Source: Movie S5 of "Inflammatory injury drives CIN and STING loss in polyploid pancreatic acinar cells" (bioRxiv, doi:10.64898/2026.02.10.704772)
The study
The authors use mouse pancreatitis and organoids grown from primary mouse acinar cells (mADOs) to ask how acinar cells with two nuclei behave during regeneration. In culture these cells change from acinar to duct-like.

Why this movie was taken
It is one of three example movies of binucleated cells used to study nuclear position, cell shape and the spindle. The mADO comes from an untreated EGFP-Tuba mouse and is at "12" (presumably day 12) of culture in Matrigel. EGFP-α-tubulin (shown cyan/blue) marks microtubules, including any spindle; there is no separate DNA or membrane marker. Single panel, maximum intensity projection of a z-stack (2 µm steps), apparently from a confocal microscope with a 20x objective. One frame every 10 min; the printed clock (h:min) runs from 00:00 to 03:10. Scale bar 10 µm.

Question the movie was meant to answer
How do the two nuclei lie relative to the cell's long and short axes, and what do the microtubules and the cell do over time?

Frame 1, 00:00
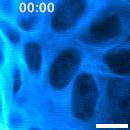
Epithelial cells in this organoid grew from pancreatic acinar cells, which in culture lose their secretory identity and become duct-like. Many adult mouse acinar cells carry two nuclei. Their microtubules, reported here by EGFP-α-tubulin, normally organise the cytoplasm and help hold nuclei in place. At mitosis the network is rebuilt into a spindle, and nuclear envelope breakdown lets tubulin enter the nuclear space. The experiment asks how paired nuclei sit relative to the cell's axes, and whether that arrangement bears on how both chromosome sets join a spindle and how the cell divides.

The cells are now in interphase: tubulin fills the cytoplasm but is kept out of smooth, oval nuclei, so their envelopes are intact, and no spindle is visible. The central nucleus, about 13 by 8 µm, and a similar one beside it are separated by only a thin strip of tubulin-rich cytoplasm, staggered with their long axes roughly aligned. They are probably the binucleated pair, but without a membrane marker, and in a projection that can overlay cells, they could belong to neighbours. The cell's long axis is equally uncertain. Denser tubulin along one side of the field may be microtubule-rich cortex or several overlapping cells.

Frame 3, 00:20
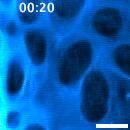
The cells stay in interphase: every nucleus still excludes tubulin behind a smooth outline, and no spindle or dense pair of asters has formed, so microtubules are still serving as an interphase scaffold. The two candidate partner nuclei shift together by about 3.5–4 µm in 20 min. They stay staggered across the thin tubulin-rich strip, although their centres move slightly apart, from about 11 to 13 µm. That fits a shared cytoplasm, with microtubules and motors probably holding the nuclei near each other, but it doesn't prove one cell. Nuclei beyond the pair move only about 2 µm, and one on the opposite side moves about 3 µm in a different direction. The epithelium is therefore probably deforming, and this motion could carry the pair along.

Other nuclei change outline, one from angular to round and one from a sliver to a full oval; tilting through the imaged depth could explain this as well as true reshaping. A tubulin-rich line beside a neighbouring nucleus becomes a smooth arc, possibly cortical microtubules along a cell border.

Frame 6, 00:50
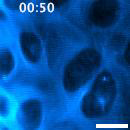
One cell may be starting to prepare for mitosis, with microtubule foci appearing at both candidate partner nuclei in turn. Around the central nucleus, a small bright spot sits at a shallow notch at 00:30 and a compact focus lies at its tip at 00:40. Over the nucleus beside it, tubulin gathers first as a faint streak, by 00:40, and then as two bright foci about 7 µm apart at 00:50, while the nuclear outline becomes indented and lobed. Centrosomes that nucleate denser microtubules and press into the envelope in prophase would look like this. The rest of the second nucleus still excludes tubulin, so its envelope has probably not broken down, and there is no spindle yet. Alternatively, another nucleus has slid over it, with microtubules in the cytoplasm between them; a projection cannot separate these readings.

The central nucleus keeps a smooth outline at 00:50 and its earlier focus is no longer distinct. That focus may have moved, faded or left the clearest depth, so the foci cannot be counted as centrosomes. Nuclei sharing cytoplasm usually enter mitosis nearly together, so whether the central nucleus follows bears on the pairing. Nuclei elsewhere also shift, so the epithelium is still rearranging.

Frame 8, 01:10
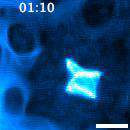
The cell has entered mitosis, and the two candidate partner nuclei go in almost together. By 01:00 the second nucleus has lost its outline and filled with tubulin, while the central nucleus is fading but still partly excludes it; a tubulin-rich bundle about 15 µm long lies between them. By 01:10 both nuclei are gone and one connected spindle stands in their place. The second envelope therefore probably opened first, with the other following within about ten minutes. This strongly supports a shared cytoplasm and favours prophase over overlapping nuclei as the reading of the earlier foci.

The spindle has four pointed ends, with neighbouring ends roughly 8–12 µm apart, so it is multipolar in projection. A binucleated cell can carry four centrosomes into mitosis, each able to form a pole. Two bipolar spindles lying side by side could look similar, and without a DNA marker the chromosomes' arrangement is unknown.

Tubulin signal in the surrounding cytoplasm falls by nearly half in ten minutes, while the brighter cells alongside lose only about a tenth, so the cell is probably drawing its interphase network into the spindle. This dimming reveals part of the cell's border, sharp only against the brighter neighbours. Neighbouring nuclei on that side shift by 3–7 µm, perhaps pushed by mitotic rounding, though tissue movement could contribute.

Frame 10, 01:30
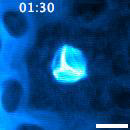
The cell is remodelling its multipolar spindle while still apparently before anaphase. By 01:20 two of the four poles have come within about 3 µm of each other (roughly 8 µm at 01:10), and by 01:30 three corners remain, roughly 9–12 µm apart. Extra centrosomes often cluster this way, drawn together by minus-end-directed motors such as dynein or HSET, so two poles may be merging.

Rotation could give the same view: dense microtubule bundles now run from each corner to a central junction, as they would if a tetrahedral spindle pointed its fourth pole toward or away from the viewer. The projection cannot separate three poles from four, but shared bundles weaken the idea of two independent bipolar spindles.

No furrow or spindle elongation appears, so the checkpoint is probably still holding the cell while chromosomes attach. The spindle shifts about 6 µm within the tubulin-dim cytoplasm; a neighbouring nucleus shifts similarly, so tissue movement probably contributes.

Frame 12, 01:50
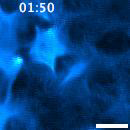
The cell has gone into anaphase with at least three spindle poles still apart, so the checkpoint has been satisfied or bypassed without the spindle becoming bipolar. In cancer and transformed cell lines, multipolar anaphase can begin while checkpoint protein remains on chromosomes (PMC2289843), so its onset does not show that every chromosome was properly attached. By 01:40 the poles had spread to about 15–17 µm apart, from 9–12 µm ten minutes earlier, and the area filled by the spindle had roughly doubled, about 40 min after envelope breakdown began. The dense bundles dimmed, as expected when kinetochore fibres shorten and disassemble, although a change in depth could add to this.

By 01:50 the poles are probably about 16–20 µm apart, marked by a bright focus, a rod-like bundle and a fainter streak. Each lies beyond a dark plate or wedge, probably chromosomes excluding tubulin, beside a broad tubulin-rich midzone. The three pole-and-plate pairs fit a three-way anaphase in projection. Some of the midzone's concave sides face the plates, so chromatin may shape them; others lie between plates, where furrows could be ingressing, though neighbouring cells could also indent them. A fourth pole may be hidden by the projection, so the eventual number of daughters is open. Earlier pole clustering evidently did not reduce the spindle to two poles.

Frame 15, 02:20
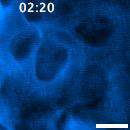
The cell is leaving mitosis: it compacts its midzone, dismantles the polar microtubules and apparently rebuilds nuclei. By 02:00 the midzone narrows from about 11 µm to a bundle 2–4 µm wide and some 13 µm long. Such compaction strengthens the case for furrowing and is typical of antiparallel microtubules gathered by an ingressing furrow. Its forked end faces the place where one chromosome plate lay. The polar focus fades over the same period.

By 02:10 the bundle has largely disassembled, and by 02:20 a thin curved line remains, perhaps a midzone remnant or microtubules along a new cell border. Smooth areas excluding tubulin flank it, one about 8–9 µm across and the other about 10–13 µm. They lie roughly where two of the dark plates were, so they are probably daughter nuclei resealing their envelopes, though one could be a neighbour. A third tubulin-free body becomes clear by 02:10 beyond the forked end, on the side of the third plate. It is a candidate third daughter, but the field edge partly hides it. Without a membrane marker, completed cytokinesis and daughter number remain unproven.

A second cell, about 25 µm away, may also be dividing. A dense tubulin body about 10 µm wide enters at the field edge inside tubulin-dim cytoplasm, and by 02:20 a dark band separates two tubulin-rich parts, as in anaphase.

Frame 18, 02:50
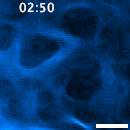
The probable daughter cells are back in interphase and rebuilding their microtubule scaffold. The thin midzone remnant is lost within the first 10 min, and broader tubulin-rich cytoplasm now separates the two candidate nuclei. They keep a centre-to-centre distance of about 10–11 µm and move together by about 5 µm, but nearby nuclei shift similarly, so the tissue is carrying them. Their separation fits two daughters, yet they could still share one cytoplasm; no distinct midbody is visible between them.

The larger nucleus goes from round at 02:40 to wedge-shaped at 02:50, enclosed by dense tubulin bands that taper to a point. Microtubules and respreading cytoplasm are probably shaping it, though tilt could contribute.

Farther from this pair, a hazy area sharpens into a large tubulin-excluding nucleus. A nucleus already lay on that side at 01:30–01:40, before the chromosomes had visibly separated, so this is more likely a neighbour than a third daughter.

The second cell, at the field edge, appears to finish its own division. At 02:30 a dark body lies between a dense tubulin patch and a bar about 8–9 µm long; by 02:50 the patch has dispersed, tubulin-poor nuclei lie on either side of the bar, and the bar has thinned to about 1.5 µm. Polar microtubules disassembling while a midzone compacts toward a midbody would explain this.

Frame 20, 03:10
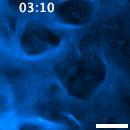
The probable daughters stay in interphase: no spindle reforms, and microtubules remain in the cytoplasm around the nuclei. The larger candidate nucleus changes from a wedge to a round body with a small lobe, notched on one side. Dense tubulin first lines that side as a straight band, then curves around the nucleus as its pointed tip disappears. The cytoskeleton and nucleus are probably reshaping together. The lobe could reflect chromosome sets enclosed unevenly after multipolar anaphase, but tilt or an overlapping nucleus would look similar.

This nucleus and two others shift about 2–4 µm, mainly the same way, so the tissue is still moving. The smaller candidate beside it, at the field edge, loses its clear outline. The large, more distant tubulin-poor area spreads to roughly 15 µm and looks mottled, as overlapping nuclei might; it probably belongs to neighbours.

In the second dividing cell, the bar shortens and thins to a rod about 6 µm long and about 1 µm wide by 03:10. This fits a midbody that has not yet been cut or dismantled.

The movie therefore supports paired nuclei entering one multipolar mitosis, but leaves daughter number, ploidy and orientation to the cell axes unresolved.

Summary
Microtubules support the cytoplasm in interphase and are rebuilt into a spindle in mitosis. EGFP-α-tubulin shows both states in this duct-like organoid epithelium. From 00:00 to about 00:40, two adjacent nuclei exclude tubulin and move together while the tissue shifts. Tubulin foci, probably prophase centrosomes, appear at the central nucleus by 00:30–00:40 and over its partner by 00:50. The partner loses its outline by 01:00 and the central nucleus by 01:10, when one connected spindle stands in their place, which supports a single binucleated cell. The spindle shows four poles at 01:10 and three corners by 01:30, through clustering or rotation. The poles spread by 01:40, marking anaphase, and at 01:50 three poles each lie beyond a probable chromosome plate. The midzone compacts by 02:00, probably within ingressing furrows, and is largely dismantled by 02:10. At 02:20 two tubulin-free nuclei flank its remnant and a third candidate lies at the field edge. Until 03:10 the two clear nuclei remain in interphase, surrounded by rebuilt microtubules. A second cell at the opposite edge probably completes its own anaphase and telophase from 02:20. The number of daughters, the completion of cytokinesis and their ploidy remain unknown.

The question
Partly. Before mitosis the probable partner nuclei lie side by side but staggered, about 11–13 µm between centres, with long axes about 15–30° apart. Their relation to the cell's long and short axes cannot be measured: there is no membrane marker, and the cytoplasm that dims at mitosis shows the cell's border only on some sides. The authors' caption places the nuclei along the long axis and calls the division multipolar; the frames support the second statement and cannot test the first. The microtubule response is clearer: interphase scaffold (from 00:00), probable prophase foci (00:30–00:50), staggered envelope loss (01:00–01:10), a shared multipolar spindle (01:10–01:30), anaphase (01:40–01:50), midzone compaction (02:00) and an interphase network again (02:20–03:10). The frames do not show how many cells result.

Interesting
1. The two nuclei do not open at the same moment: at 01:00 one has filled with tubulin while the other still partly excludes it. Centrosomes pressing on one envelope may tear it first, or the nuclei may differ in readiness. In a companion movie of a binucleated cell, one nucleus also remains outlined as the spindle begins to form. Confidence is moderate for the stagger, low for its cause; live centrosome, lamin and DNA markers in the unprojected stack would test it.

2. The cell enters anaphase with a multipolar spindle about 40 min after envelope loss begins, much like the 30–50 min in two companion cells that divide in a bipolar manner. Multipolarity therefore did not obviously prolong mitosis here, whereas multipolar cancer cells had a prolonged metaphase and bypassed the checkpoint (PMC2289843). Confidence is moderate for multipolar anaphase and low for checkpoint state or unequal segregation, with one cell and 10 min frames. Live H2B and kinetochore markers, a checkpoint reporter and daughter karyotyping would test it; HSET inhibition would ask whether poles were clustering.

3. The second cell's tubulin bar narrows into a thin rod still present at 03:10, like the long-lived midbody in one companion bipolar division, but no such rod persists between the multipolar cell's candidate daughters. Its furrows may have regressed, as in 40–67% of dividing chromosomally unstable cancer cells with multipolar segregation (PMC2719800), or the midbody may be hidden or short-lived; another companion bipolar cell also shows no clear rod. Confidence is low; midbody (MKLP1) and membrane markers, followed for longer, would distinguish these.

